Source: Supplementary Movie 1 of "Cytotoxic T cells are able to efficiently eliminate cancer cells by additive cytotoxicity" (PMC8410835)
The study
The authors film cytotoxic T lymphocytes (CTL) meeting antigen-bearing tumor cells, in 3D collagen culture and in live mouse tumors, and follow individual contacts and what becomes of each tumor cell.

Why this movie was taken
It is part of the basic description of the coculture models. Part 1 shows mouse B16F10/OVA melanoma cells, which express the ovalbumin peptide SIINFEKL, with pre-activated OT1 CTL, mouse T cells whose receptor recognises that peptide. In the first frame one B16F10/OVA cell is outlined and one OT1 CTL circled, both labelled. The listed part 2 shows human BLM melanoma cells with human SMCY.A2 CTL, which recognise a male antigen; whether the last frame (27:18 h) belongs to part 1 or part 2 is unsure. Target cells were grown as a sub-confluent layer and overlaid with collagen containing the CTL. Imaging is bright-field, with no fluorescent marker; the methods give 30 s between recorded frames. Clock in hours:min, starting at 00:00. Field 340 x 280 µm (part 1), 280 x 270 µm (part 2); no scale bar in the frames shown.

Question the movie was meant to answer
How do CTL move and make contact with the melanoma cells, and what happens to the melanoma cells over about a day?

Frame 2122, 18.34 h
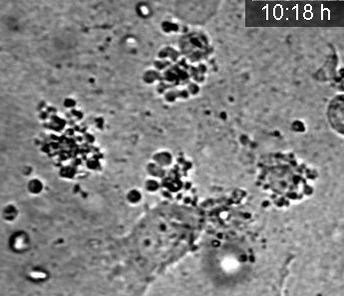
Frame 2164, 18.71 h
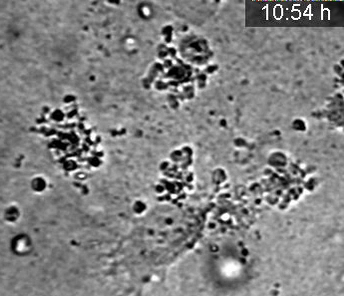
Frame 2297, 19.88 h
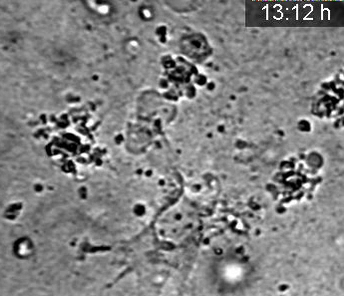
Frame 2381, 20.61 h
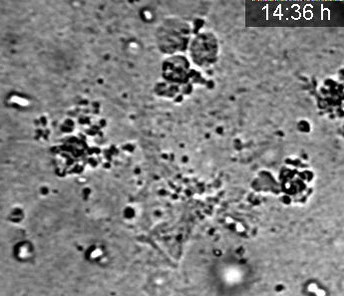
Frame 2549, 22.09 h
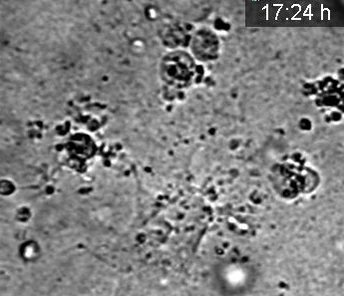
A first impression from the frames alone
Bright body stays at a disintegrating corpse for about 13 hours, then changes shape and apparently leaves. Seen: a refractile spot lies in the granular corpse at 10:18. An elongated refractile body keeps nearly the same place in every sampled frame from 12:30 to 22:48, while the corpse around it falls to particles. At 24:18 there are two refractile objects, and by 25:48 only a small dot remains. Established: live CTL can arrest for long periods while receptor signalling persists. Inference: if this is one live CTL, it stayed on a dead target for half a day and could resume movement, which would be an extreme case of a killer held by a corpse. The summary mentions corpse visits lasting about an hour in the mouse part, not this. The alternative is an inert refractile crystal or fragment (the dot that remains), briefly joined by a passing CTL at 23:36-24:30.

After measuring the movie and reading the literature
Bright speck stays; a visiting cell leaves
One bright body lay in a dead melanoma cell's remains for about 11 hours, changing only slowly, and its apparent departure coincides with a separate moving cell that arrived, touched it and moved off while a smaller bright spot stayed in place; nothing in the movie tells whether the body was alive.

First, what could not be settled. The movie has no CTL label and no viability dye, and only every sixth frame was available, so whether the body is alive, and its identity during the half hour of overlap with the visitor, are untested. There is one body in one movie.

Killer T cells can linger on a target they have killed. The first reader proposed an extreme case: a bright body staying about 13 hours at a disintegrating human melanoma corpse, then changing shape and leaving.

A long-lived body is there. From about 12:40 to 23:30 a two-lobed refractile body lies in the debris. In 109 of 109 six-minute intervals its patch correlation is at least 0.86, and in 107 it is at least 0.90; a debris particle gives a median of 0.93. It is not strictly rigid: correlation falls to 0.66 over three hours, partly through a slow turn of about 35 degrees. Before 12:40 the bright pattern changes, with only 6 of 34 intervals reaching 0.86, so 11 hours is supported and 13 is not.

The departure does not hold as described. In frame 2917 the body and a separate elongated moving cell are both in view. The newcomer reaches the body within six minutes, a worm-like cell probes around it for about an hour, and by 2983 that cell is clear of a spot that remains at the old place to the end. The first reader named an arriving and leaving second cell as part of a refutation. Two measurements complicate this: the spot is about 30% smaller than the body, and during 2929-2935 only one object's worth of bright area is visible. The visitor may have compacted, turned or taken part of the body, and a swap of identities is unlikely but not excluded.

The best reading is a non-motile body, fragment or dead cell, with a passing visitor. One other corpse in the field held a bright inclusion for about three hours without a resident cell being seen. A live but arrested CTL remains possible: the only labelled comparison is one mouse CTL over six intervals, at 0.55-0.91, and it is too small to exclude this.

The paper names post-mortem contact the "necrophilic phase" and plots it, with longest bars near five hours in MEC-1/OVA and in BLM. The ordinary phenomenon is reported; the extreme example is not established. Other movies show mouse cells only and were viewed as sheets, so they do not test it. Interest is low.

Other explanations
1. Live CTL arrested on the corpse for ~11 h and left there, rounded: about 8%. For: CTL-like size, slow outline change. Against: no protrusions seen, 107 of 109 intervals at or above 0.90. The labelled-CTL comparison is too small to exclude it.
2. Identity swap: the body was a CTL that left at ~2983 and the newcomer became the spot: about 6%. For: overlap at 2929-2947; the leaver's bright area (94-120 px) is not decisive. Against: the spot sits at the body's old place and is at once static (median 0.96 over 2989-3145), while the leaver moves like the arrival.
3. One CTL, no visitor, simply leaving: under 1%; a visitor is seen.
4. CTL(s) present during ~9:18-12:40, the later body being their remnant: about 12%, mostly inside the best explanation. For: changing pattern. Against: neighbouring BLM cell jostles the corpse.
5. Imaging artefact: under 2%; no repeated frames, and the body turns.

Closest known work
PMC8410835 (source; passages, Supplementary Figs 1 and 2, Figs 1 and 4 opened): same system; CTL stay at dead targets for up to ~5 h. Differs: an ~11 h stay, of a body not shown to be a CTL.
PMC5059872 (opened, passages): WF10 keeps CTL from detaching from dying targets via LFA-1/L-plastin; drug-induced, no half-day dwell in the passages read.
PMC4979520 and PMC7614748 (search abstracts only, not opened): primary WF-10 report; ectocytosis and CTL disengagement.
Left as new: nothing established.

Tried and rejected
Repeated frames: rejected. Stage drift: checked against blob and ring. A first motility script gave no output, replaced by a check. Bright-area bookkeeping through the visit could not settle identity. Template tracking loses centring after 2923, so the visit was judged by eye and by bright-component positions. Pooled static-site statistics in a check mix corpse and debris and were not used. My first version called the body near-rigid; the lag test made me narrow this to slowly changing.

